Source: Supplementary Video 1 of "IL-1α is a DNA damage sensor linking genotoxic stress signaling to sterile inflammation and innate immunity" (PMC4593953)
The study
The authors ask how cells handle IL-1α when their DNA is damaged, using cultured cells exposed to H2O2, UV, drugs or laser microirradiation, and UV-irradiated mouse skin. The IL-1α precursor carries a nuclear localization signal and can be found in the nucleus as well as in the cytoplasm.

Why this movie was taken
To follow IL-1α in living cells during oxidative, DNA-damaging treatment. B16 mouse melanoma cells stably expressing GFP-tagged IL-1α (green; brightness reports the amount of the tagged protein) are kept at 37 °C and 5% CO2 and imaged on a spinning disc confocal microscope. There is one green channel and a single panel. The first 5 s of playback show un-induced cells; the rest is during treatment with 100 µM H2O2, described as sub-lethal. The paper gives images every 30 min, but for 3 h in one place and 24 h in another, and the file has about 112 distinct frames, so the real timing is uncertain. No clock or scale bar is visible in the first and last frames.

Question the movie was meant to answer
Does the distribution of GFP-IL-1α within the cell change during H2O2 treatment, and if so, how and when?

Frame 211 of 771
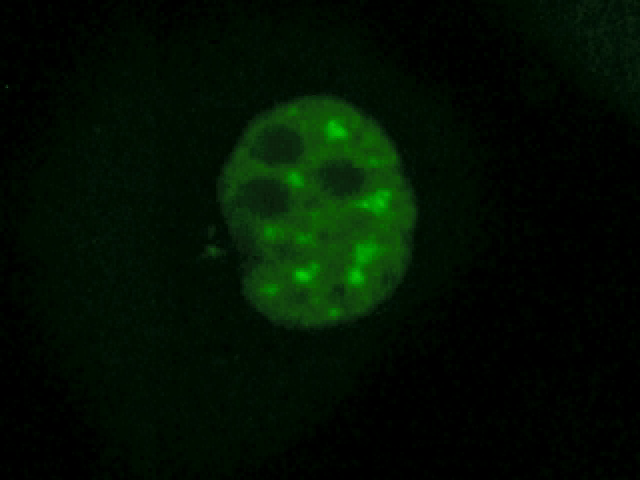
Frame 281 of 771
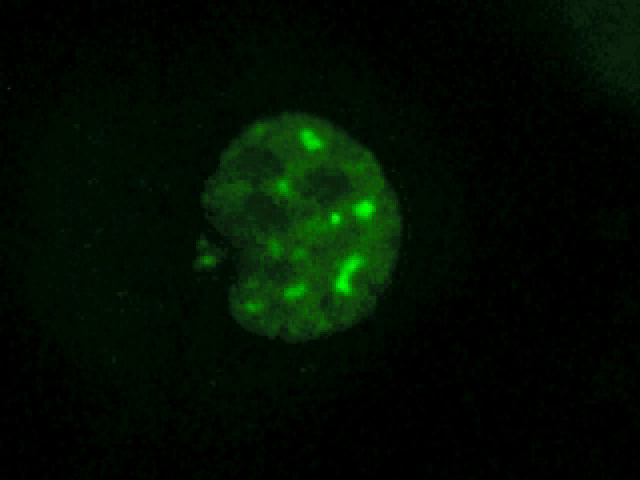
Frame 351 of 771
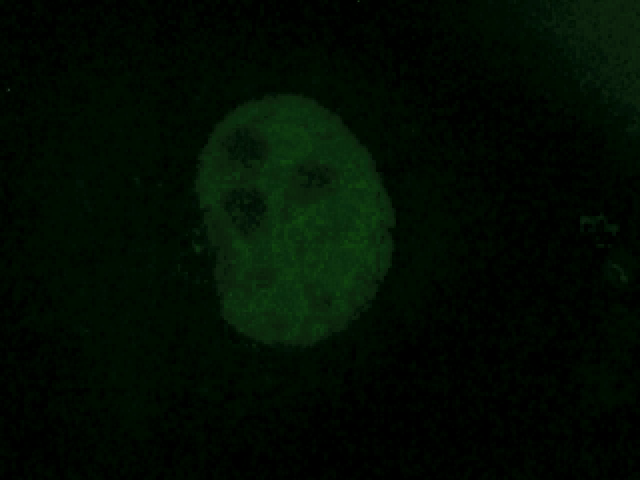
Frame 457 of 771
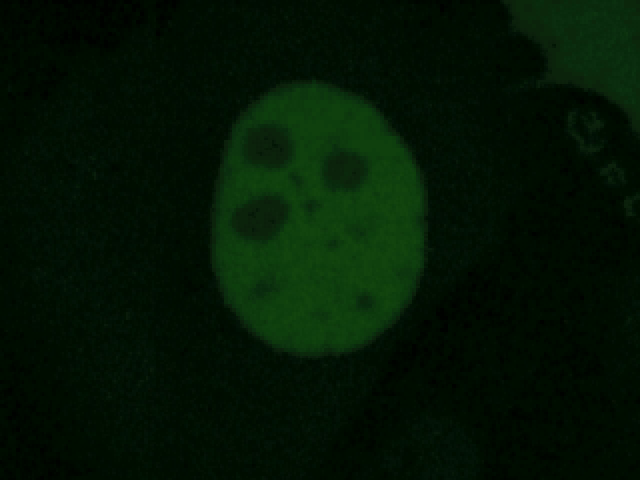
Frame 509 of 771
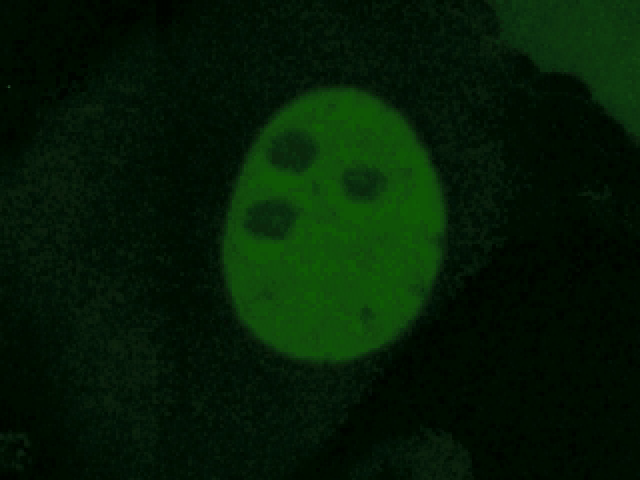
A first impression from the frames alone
GFP-IL-1α clusters in the nucleus of a stressed cell that then disperses the foci and survives. The frames show a diffuse pool becoming about a dozen foci while the cell draws in and the nucleus develops a bay. The cell then returns to a smooth nucleus with a diffuse pool and keeps moving for the rest of the movie. Earlier work links IL-1α immobilised in dense nuclear foci with apoptosis. Here foci, shrinkage and indentation occur together and then reverse. One inference is that foci mark a recoverable stress state, possibly an aborted early death programme, rather than commitment to death. A repair response, or an aborted entry into prophase, could look similar.

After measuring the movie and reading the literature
IL-1α stress spots vanish; one cell survives
After hydrogen peroxide, the one melanoma cell followed long enough gathers tagged IL-1α into spots inside the nucleus and a small cluster just outside it, then loses them within about one to two images and is still present at the end of the film.

IL-1α is both a cytokine and a nuclear protein. In this film one B16 cell carrying GFP-IL-1α meets hydrogen peroxide. The first reader saw its nuclear IL-1α gather into foci and disperse while the cell lived on.

What cannot be tested here comes first: there is no damage, DNA, aggregate or caspase marker, no z-stack, and only one cell is followed past 3.5 h. Cause and mechanism stay open.

The observation stands, for 1 of 1 cell. The file holds about 44 real images, which fits one every 30 min over ~22 h. The nucleus is smooth to frame 151. Foci appear at 159, reach 12-20 bodies and hold their places. The cell margin draws in, the nucleus shrinks by about a tenth and dents, and nucleoli blur. Within one interval at 351 the foci measure falls from 0.113 to 0.003, the nucleus expands 14% and nucleoli sharpen. The same three nucleoli remain, so the cell did not divide.

The reversal is not perfectly clean. The diffuse level falls rather than rises at the step, a few early foci sites keep a 4-5% excess until about 397, and the cell margin recovers only later.

A feature the reader missed matters most. Puncta form outside the nucleus, inside the dent. They grow with the foci, are fading at 359 and gone by 379. Fig. 1b, a different cell, shows foci, dent and puncta too, but ends at 3.5 h: 2 of 2 cells shown, both selected by the authors.

The authors read such foci as DNA damage sites, on γH2AX overlap after etoposide and laser damage. Repair would explain onset and loss, but not the body outside the nucleus or the near-simultaneous loss. Apoptosis fits poorly, as there is no fragmentation and the paper's apoptotic nuclei look different. I favour a reversible stress state with IL-1α condensed or aggregated in two places, about 40%. Repair and chromatin compaction are close rivals, and possible pre-set sites favour the latter. A focus change is unlikely, since landmarks match on both sides, but sharpness does shift slightly.

The paper reports the foci and already separates genotoxic from apoptotic foci, so 'foci need not mean death' is largely theirs. I found no mention of the dissolution, reswelling or puncta in the text, Fig. 1 and Supp. Figs 1-2. Reversible stress aggregates and chromatin compaction are known elsewhere. Videos 2 and 3 cannot test the claim.

Many cells imaged in z-stacks, with γH2AX or 53BP1, p62, a centrosome marker, a DNA dye and free GFP, would decide.

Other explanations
1. DNA-damage recruitment, then repair, ~25%. For: onset 1-2 h after H2O2 matches the text; etoposide foci overlap γH2AX and laser stripes recruit IL-1α; small residual excess at early foci sites fits slow resolution. Against: ~15 coarse bodies, some elongated, lost almost together after a plateau; puncta outside the nucleus. Test needed: γH2AX or 53BP1 in H2O2-treated cells; cannot be run.
2. Reversible chromatin compaction or volume loss, ~22%. For: shrinkage, blurred nucleoli, abrupt reswelling, possibly pre-set sites; such compaction reverses in tens of minutes (PMC4635527). Against: IL-1α-GFP is mobile and not heterochromatin-enriched at rest (PMC6092330); puncta unexplained. Test: DNA dye; cannot be run.
3. Focal-plane change at 351, ~6%. For: one plane, area and sharpness change at the step, abrupt. Against: same nucleoli, outline and residual bay; ordinary 6 px shift; neighbour 32 -> 32; puncta caught fading at 359; foci absent for the remaining frames. Test: z-stack; cannot be run.
4. Early apoptosis then recovery, ~5%. For: shrinkage, foci. Against: no fragmentation; the paper's apoptotic nuclei are collapsed. Test: caspase reporter; cannot be run.
5. Aborted prophase, ~2%. For: bay. Against: ~5.5 h if 30 min, nucleoli persist.
A medium change at 351 cannot be excluded as the trigger.

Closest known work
NEAREST OPENED: PMC4593953 (source). Same cells, drug and foci; already separates genotoxic from apoptotic foci; puncta visible in Fig. 1b but unmentioned. Left as new: loss of the foci, reswelling and survival (1 cell), and the puncta outside the nucleus (2 cells).
PMC6294141 (opened, passages): transient, reversible aggresome-like structures under oxidative stress, nuclear p62-based ones promote death; different protein, opposite fate.
PMC4635527 (opened, passages): stress chromatin compaction that reverses with survival; not IL-1α.
PMC6092330 (opened, passages): IL-1α-GFP mobile and not heterochromatin-enriched; no stress foci in the passages read.
PMC2593798, PMC6170572, PMC5855741 (abstracts only): inclusions denting nuclei; anastasis; 53BP1 foci that rise and decline.
Cohen et al. 2010 (apoptotic foci): not opened; an id recalled from memory was not in the open collection. Known only through the source paper.

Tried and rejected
Nucleolus-landmark alignment failed in several frames; replaced by shape registration, which is still imperfect. Cell area after 351 unusable: offset rises and neighbours merge. Red/green ratios cannot identify the puncta, since they change with brightness. Call-35 mask gave solidity inconsistent with a check (no significant relation to foci, rho 0.37, p 0.09) and an edge artefact at frame 133; its solidity was not used. Cytoplasmic rise during foci, reported by the paper, was not seen here (ring 15 -> 12), but cytoplasm is near the display floor. Lamp or gain change at 351 rejected: neighbour unchanged. My first version said the diffuse pool recovers at the step; a check shows it does not, and this is corrected.

